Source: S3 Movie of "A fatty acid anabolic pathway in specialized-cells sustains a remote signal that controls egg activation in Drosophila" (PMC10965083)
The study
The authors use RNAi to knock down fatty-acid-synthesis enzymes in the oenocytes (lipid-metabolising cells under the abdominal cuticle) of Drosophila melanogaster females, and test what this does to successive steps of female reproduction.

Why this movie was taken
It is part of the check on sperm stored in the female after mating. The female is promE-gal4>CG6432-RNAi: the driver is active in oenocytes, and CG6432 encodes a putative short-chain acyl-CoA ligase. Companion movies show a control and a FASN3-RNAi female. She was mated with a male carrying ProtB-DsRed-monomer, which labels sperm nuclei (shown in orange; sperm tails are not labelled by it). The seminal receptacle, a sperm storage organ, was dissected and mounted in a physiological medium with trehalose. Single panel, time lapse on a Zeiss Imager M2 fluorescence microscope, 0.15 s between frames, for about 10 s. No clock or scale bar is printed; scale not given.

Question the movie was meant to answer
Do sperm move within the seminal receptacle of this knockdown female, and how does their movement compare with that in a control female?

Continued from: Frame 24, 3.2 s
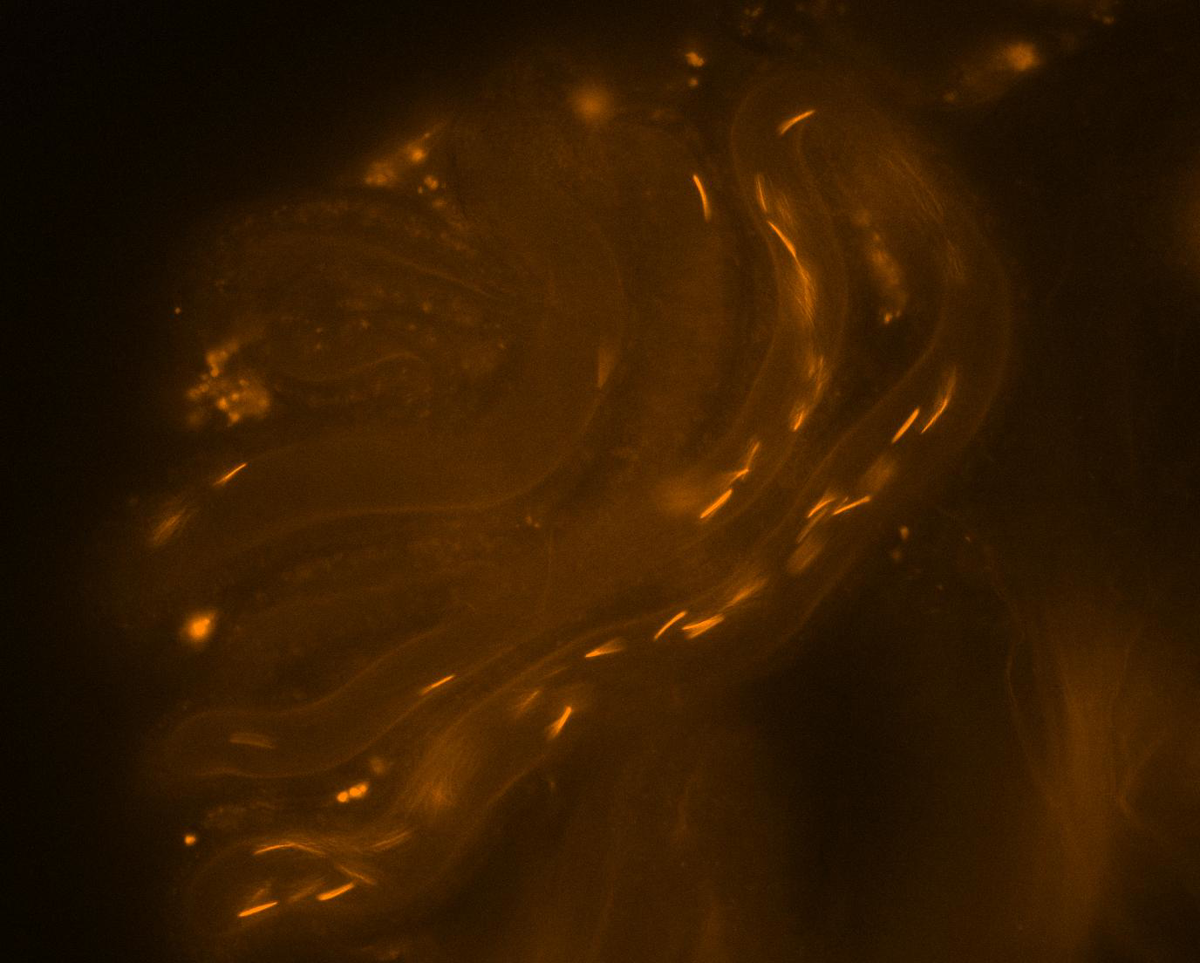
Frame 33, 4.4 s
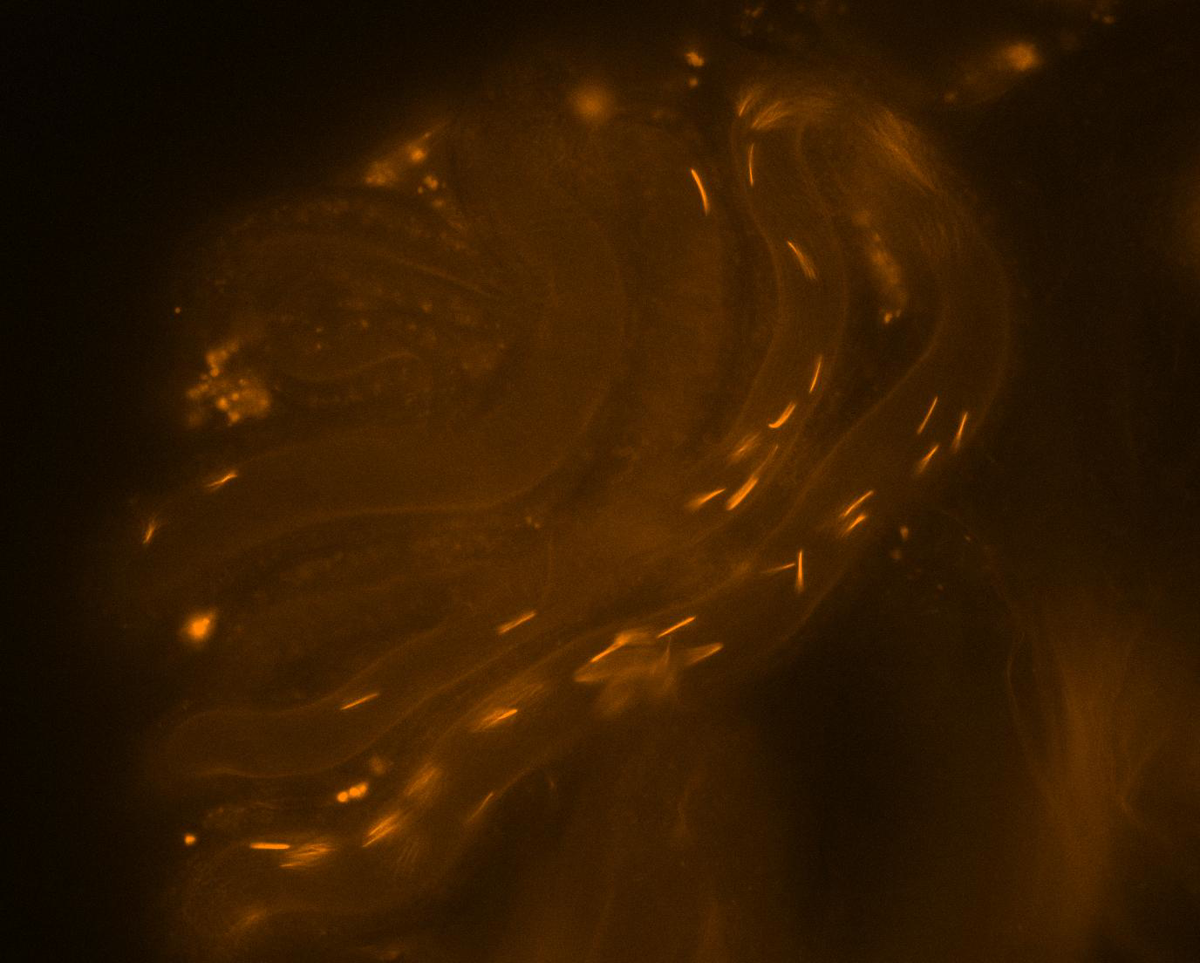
The stored sperm alternate between coordinated travel and independent turning. In the inner limb, a tight group of heads descends by two to three nuclear lengths from 3.6 to 4.4 s, then loosens into separate heads. Just below it, one head swings almost across the duct and stands crosswise for a frame. Their tails probably run together for a while, then slip apart.

In the lower loop, heads line up almost end to end along one wall, perhaps guided by it and by neighbouring tails. The line then breaks into broad fans within one or two frames, suggesting that flagellar waves swept several heads sideways together.

On the outer limb, heads first go up; a file then goes down at about one length per frame. Either some sperm reversed or others replaced them.

In the sparse loop, the head that had set off in a burst keeps accelerating outward to about four lengths in 0.3 s, over 100 µm/s on the earlier size assumption, the fastest run so far. Near the outer end another head comes inward, swings across the lumen and probably turns back, while its neighbour drifts slowly. The isolated nucleus barely moves, consistent with intermittent propulsion.

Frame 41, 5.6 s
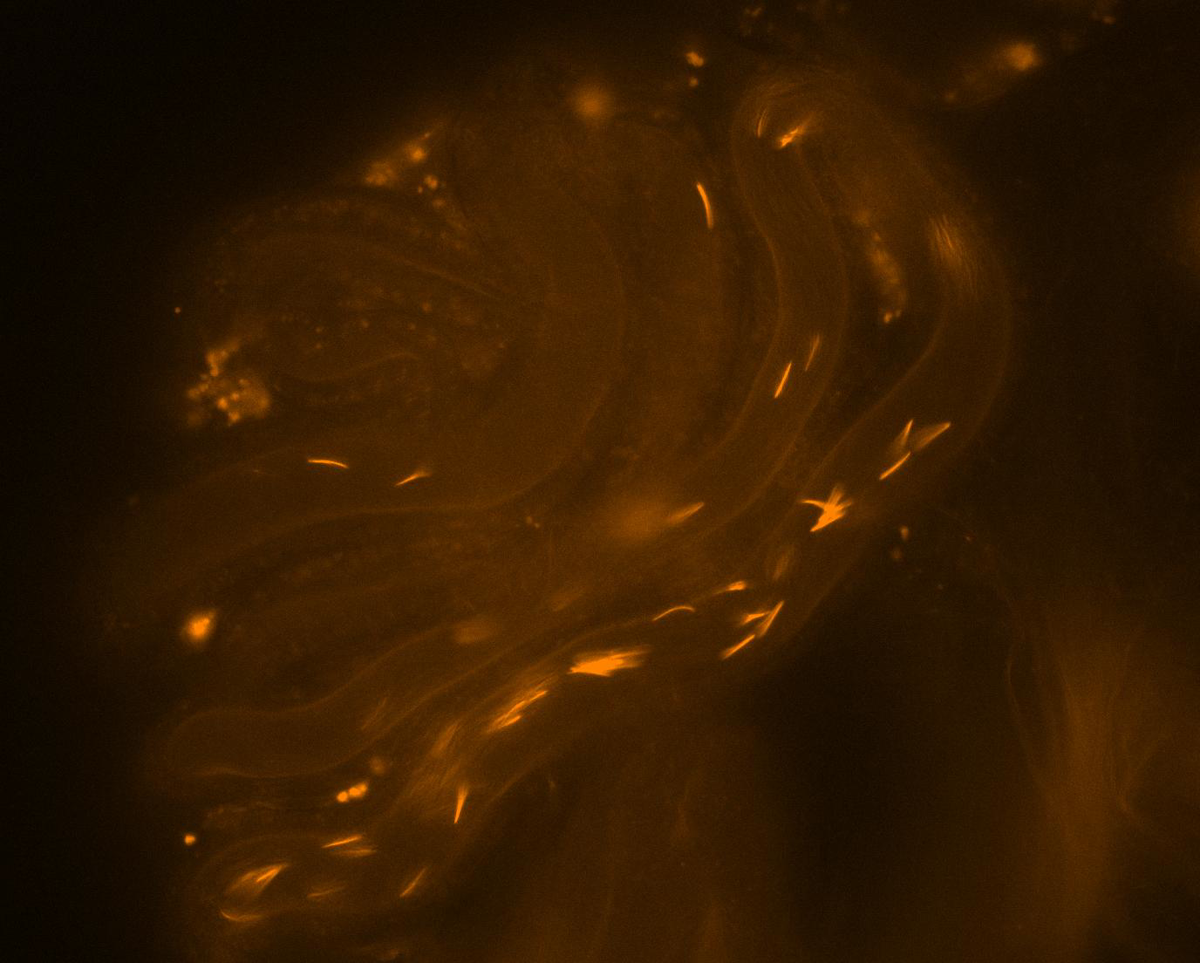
The stored sperm keep travelling in both directions, and their paths cross where the lower loop meets the outer limb. By 5.6 s several nuclei lie across one another there in a star. Heads had probably come in from both sides, so opposing tails may briefly obstruct each other, although individual identities are uncertain. Lower down, a bright bundle moves up the duct by nearly two nuclear lengths in 0.45 s, opposite to the cluster seen earlier.

In the narrow loop above, two separate heads glide toward its outer end. The leader covers about three and a half lengths in 0.6 s (near 50 µm/s on the earlier assumption), while the other lags.

In the sparse loop, the outer heads leave focus, then two heads run inward; they may have reversed or been replaced. The inner limb shows fewer crisp heads, but a haze at its lower end suggests that some have moved below the focal plane.

The isolated nucleus slides a little toward the top of its loop and then back past its starting place, ending about a third of its length farther down. It therefore shuttles rather than progresses.

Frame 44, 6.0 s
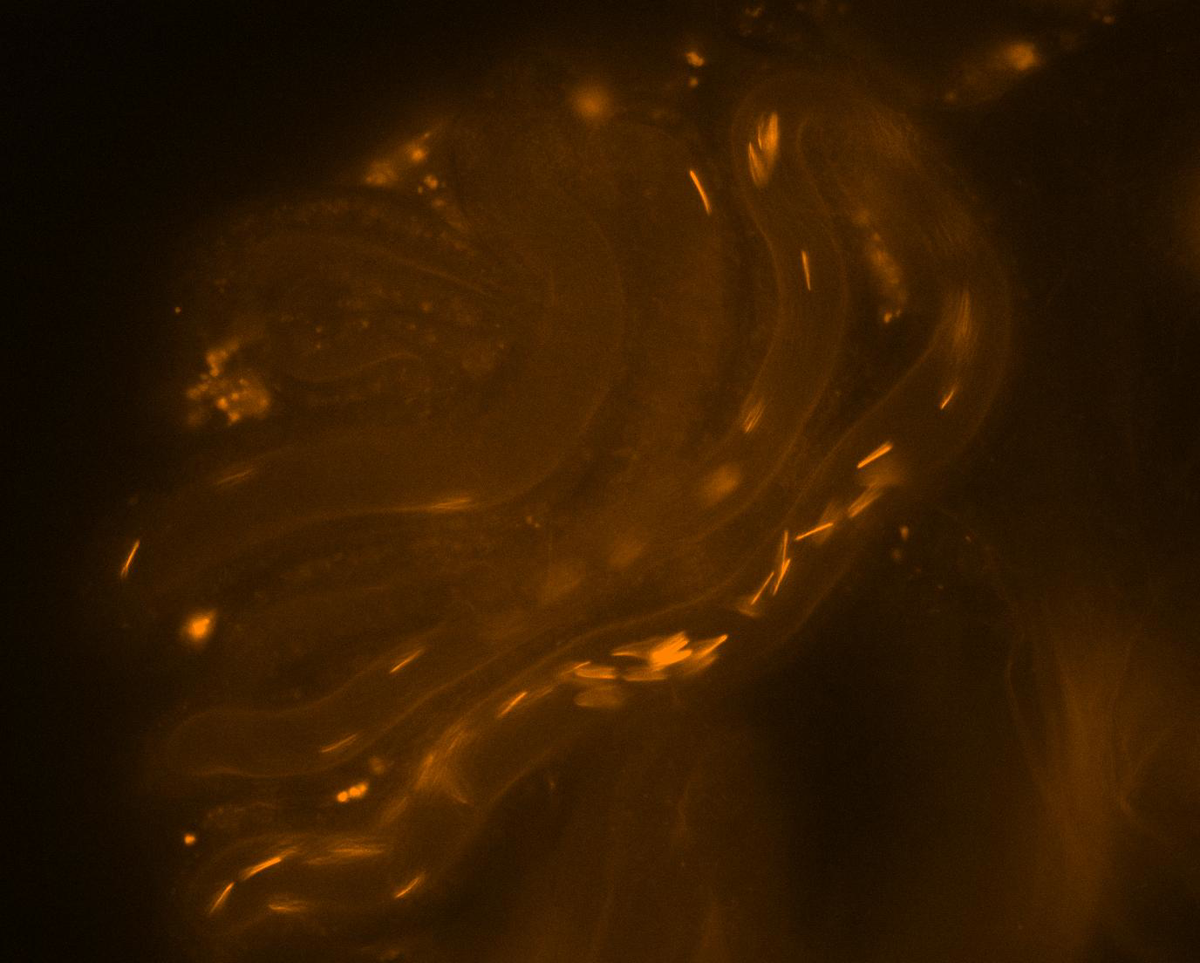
The stored sperm untangle quickly where the lower loop meets the outer limb. The star of crossed nuclei opens into separate heads within one frame and is strung out along the duct by 6.0 s, so any obstruction between opposing tails was brief. Below it, the bright bundle advances by nearly one and a half nuclear lengths, while heads behind it move faster and close up. This probably reflects local crowding, with neighbouring tails limiting one another's progress.

Elsewhere, sperm keep their own headings. In the inner limb, two neighbouring heads part, one climbing about two lengths and the other descending roughly one. In the sparse loop, a head probably runs inward about three lengths in 0.45 s (near 60 µm/s on the earlier assumption), blurring and refocusing on the way.

The isolated nucleus goes on down its loop by about a third of its length, then swings back toward the top by roughly two-thirds within two frames. This is another turn in its shuttling, perhaps because a partly restrained tail tugs it both ways.

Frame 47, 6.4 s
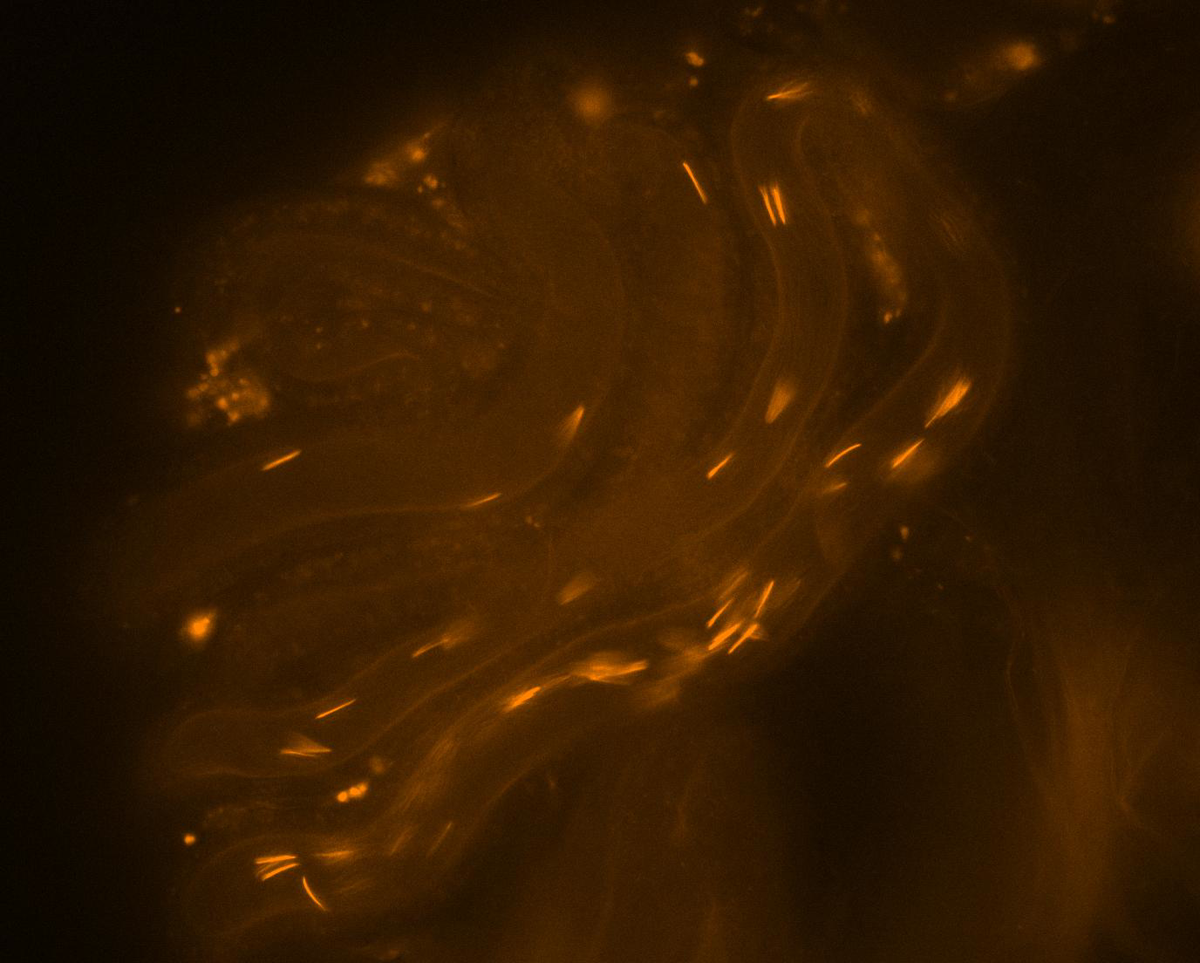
The stored sperm pass at close quarters without stopping one another, so opposing traffic need not become a jam. On the outer limb, one head climbs just over two nuclear lengths while another descends nearly two; they lie side by side at 6.2 s and then separate. A similar exchange probably occurs low in the inner limb. Near the upper bend, a descending head and a climbing one draw level as a parallel pair, while another rounds the bend. Pairing therefore need not mean a shared heading.

In the sparse loop, the outermost head probably runs inward about four lengths in 0.45 s, near 80 µm/s on the earlier size assumption, faster than most but slower than the outward burst seen in this loop before. In the lower loop, the bundle climbs about two lengths and opens into parallel heads as a descending file meets it, perhaps because its tails slip apart; identities blur there.

The isolated nucleus slides only about a fifth of its length, still toward the top of its loop.

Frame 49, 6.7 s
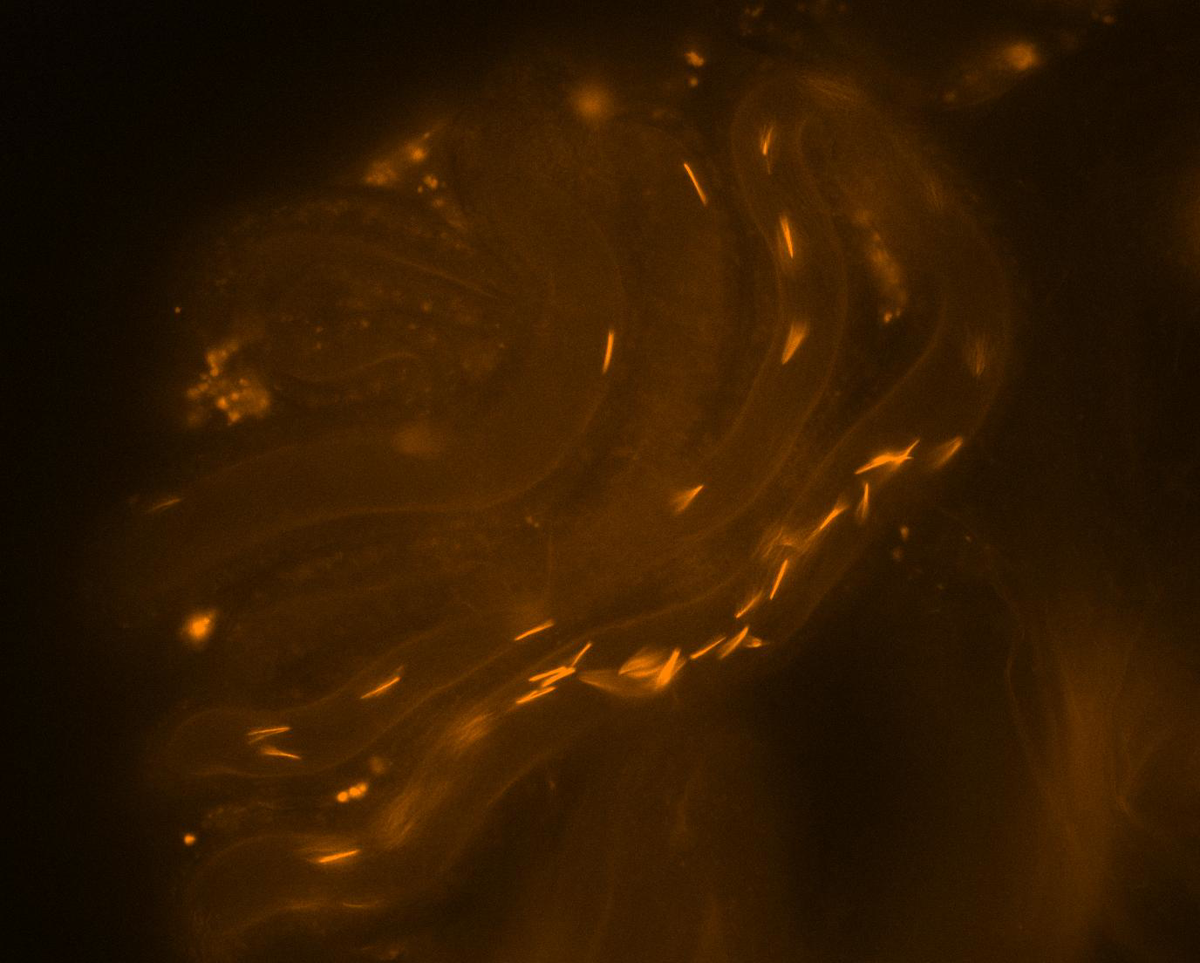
The stored sperm keep swimming on separate courses, each probably driven by its own tail. In the inner limb the parallel pair parts, one head climbing about one and a half nuclear lengths and the other descending under one, which supports my reading that they were passing rather than travelling together. Lower down, a fanned head climbs while its neighbour descends, each by a little over one length.

In the sparse loop, a head follows the wall inward for nearly two lengths, realigning from a fan to a crisp needle; another probably runs inward about three lengths before blurring out of focus.

On the outer limb, one nucleus appears sharply bent for a single frame, perhaps flexed as its tail and neighbouring sperm push against it, although two overlapping heads could look the same. The crowd below it spreads into a file along the duct, so the crossing again clears without a lasting jam.

The isolated nucleus scarcely moves.

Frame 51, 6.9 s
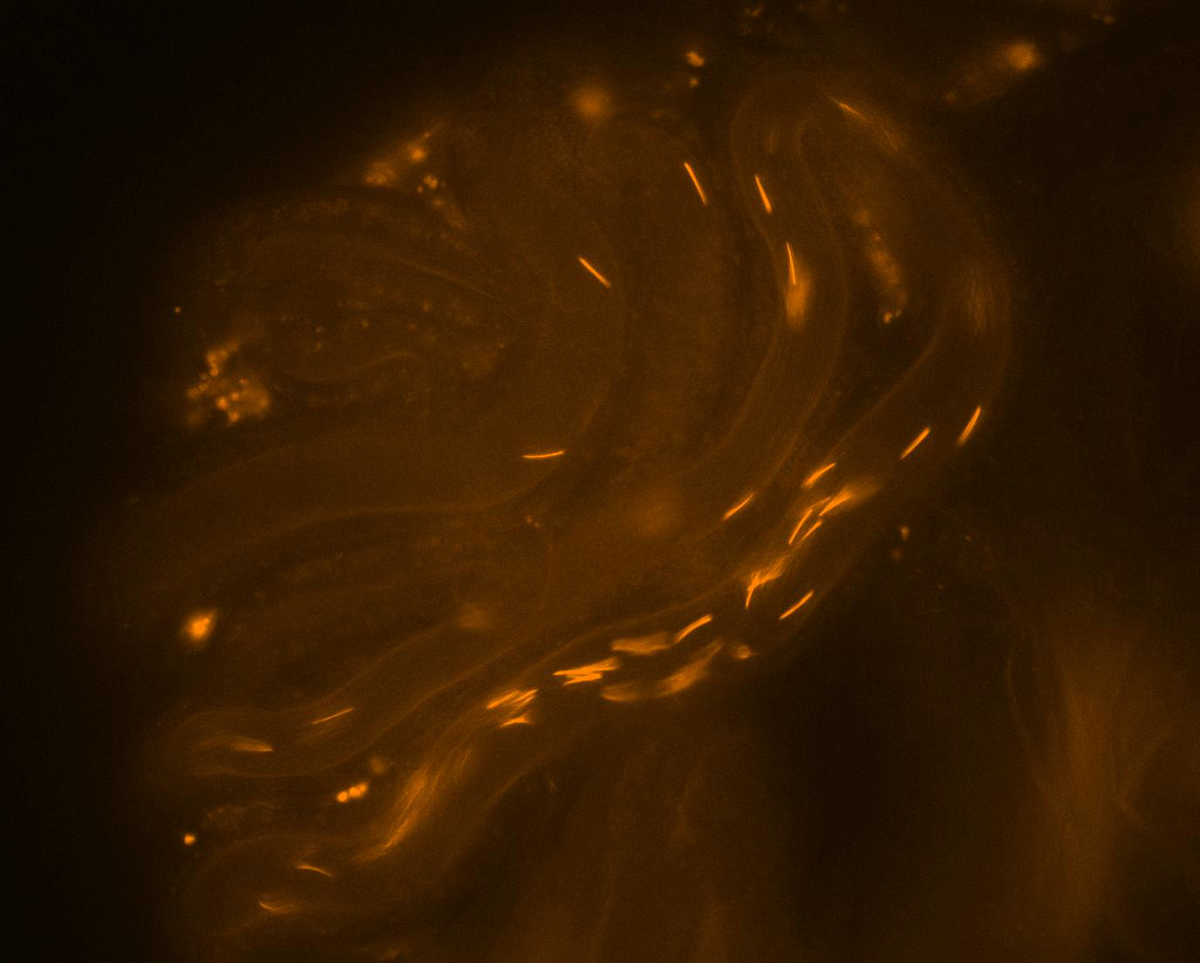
The stored sperm keep separating after close contact, so overlap between heads does not hold them together. On the outer limb, a crossed pair probably opens into two straight nuclei, one descending about one and a half lengths while the other climbs slightly. This favours overlap over true bending for the kinked nucleus I described earlier.

In the sparse loop, one head runs inward along the curved wall, covering about two lengths in 0.3 s (near 60 µm/s on the earlier assumption), and then tilts away from the wall. A second crisp head appears behind it, probably rising into focus from a haze farther out.

In the inner limb, two heads descend at different rates. A third climbs about one length, then stalls and smears where it meets the lower of the two, perhaps because its tail shakes the head without advancing it.

The crowded bundle in the lower loop spreads into fans along the outer wall, though identities blur there. The isolated nucleus again scarcely moves.

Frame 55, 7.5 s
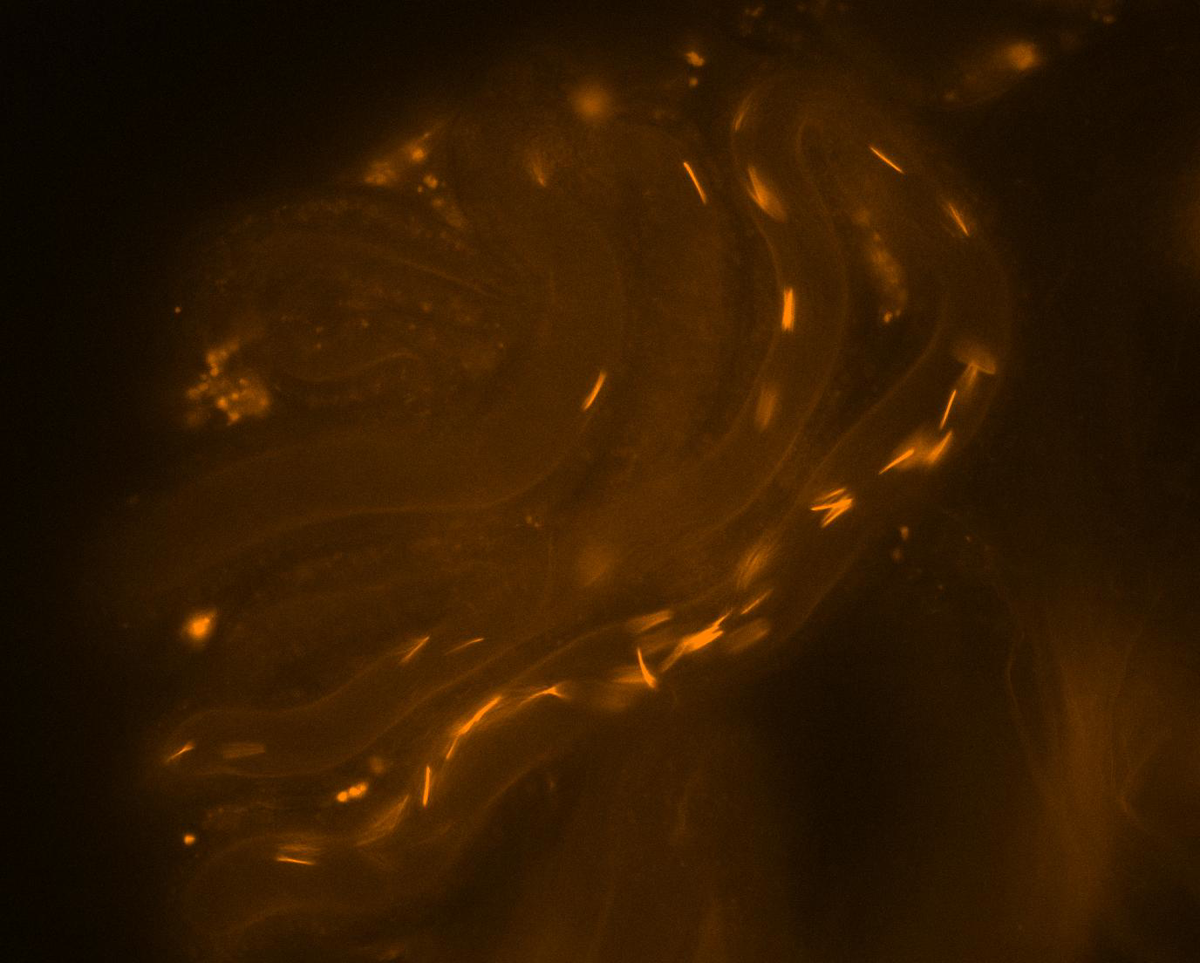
The stored sperm still pass freely and change speed individually, as expected if each tail supplies its own thrust. In the narrow loop above the lower one, a head probably runs inward by three to four nuclear lengths in 0.6 s (near 55 µm/s on the earlier assumption), passing another that emerges from haze and travels outward.

In the loop beside the isolated nucleus, one head hesitates, then covers over one length in the last 0.15 s as it turns with the wall. Another ahead of it goes the same way and leaves focus.

In the inner limb, a descending head catches a slower one until they overlap, while a defocused group keeps descending below. On the outer limb, a head climbs about two lengths before a broad fan appears across the duct, probably flagellar sweeping.

In the lower loop, one nucleus arcs smoothly across the lumen, which suggests real flexing, though overlap remains possible. The isolated nucleus stays put.

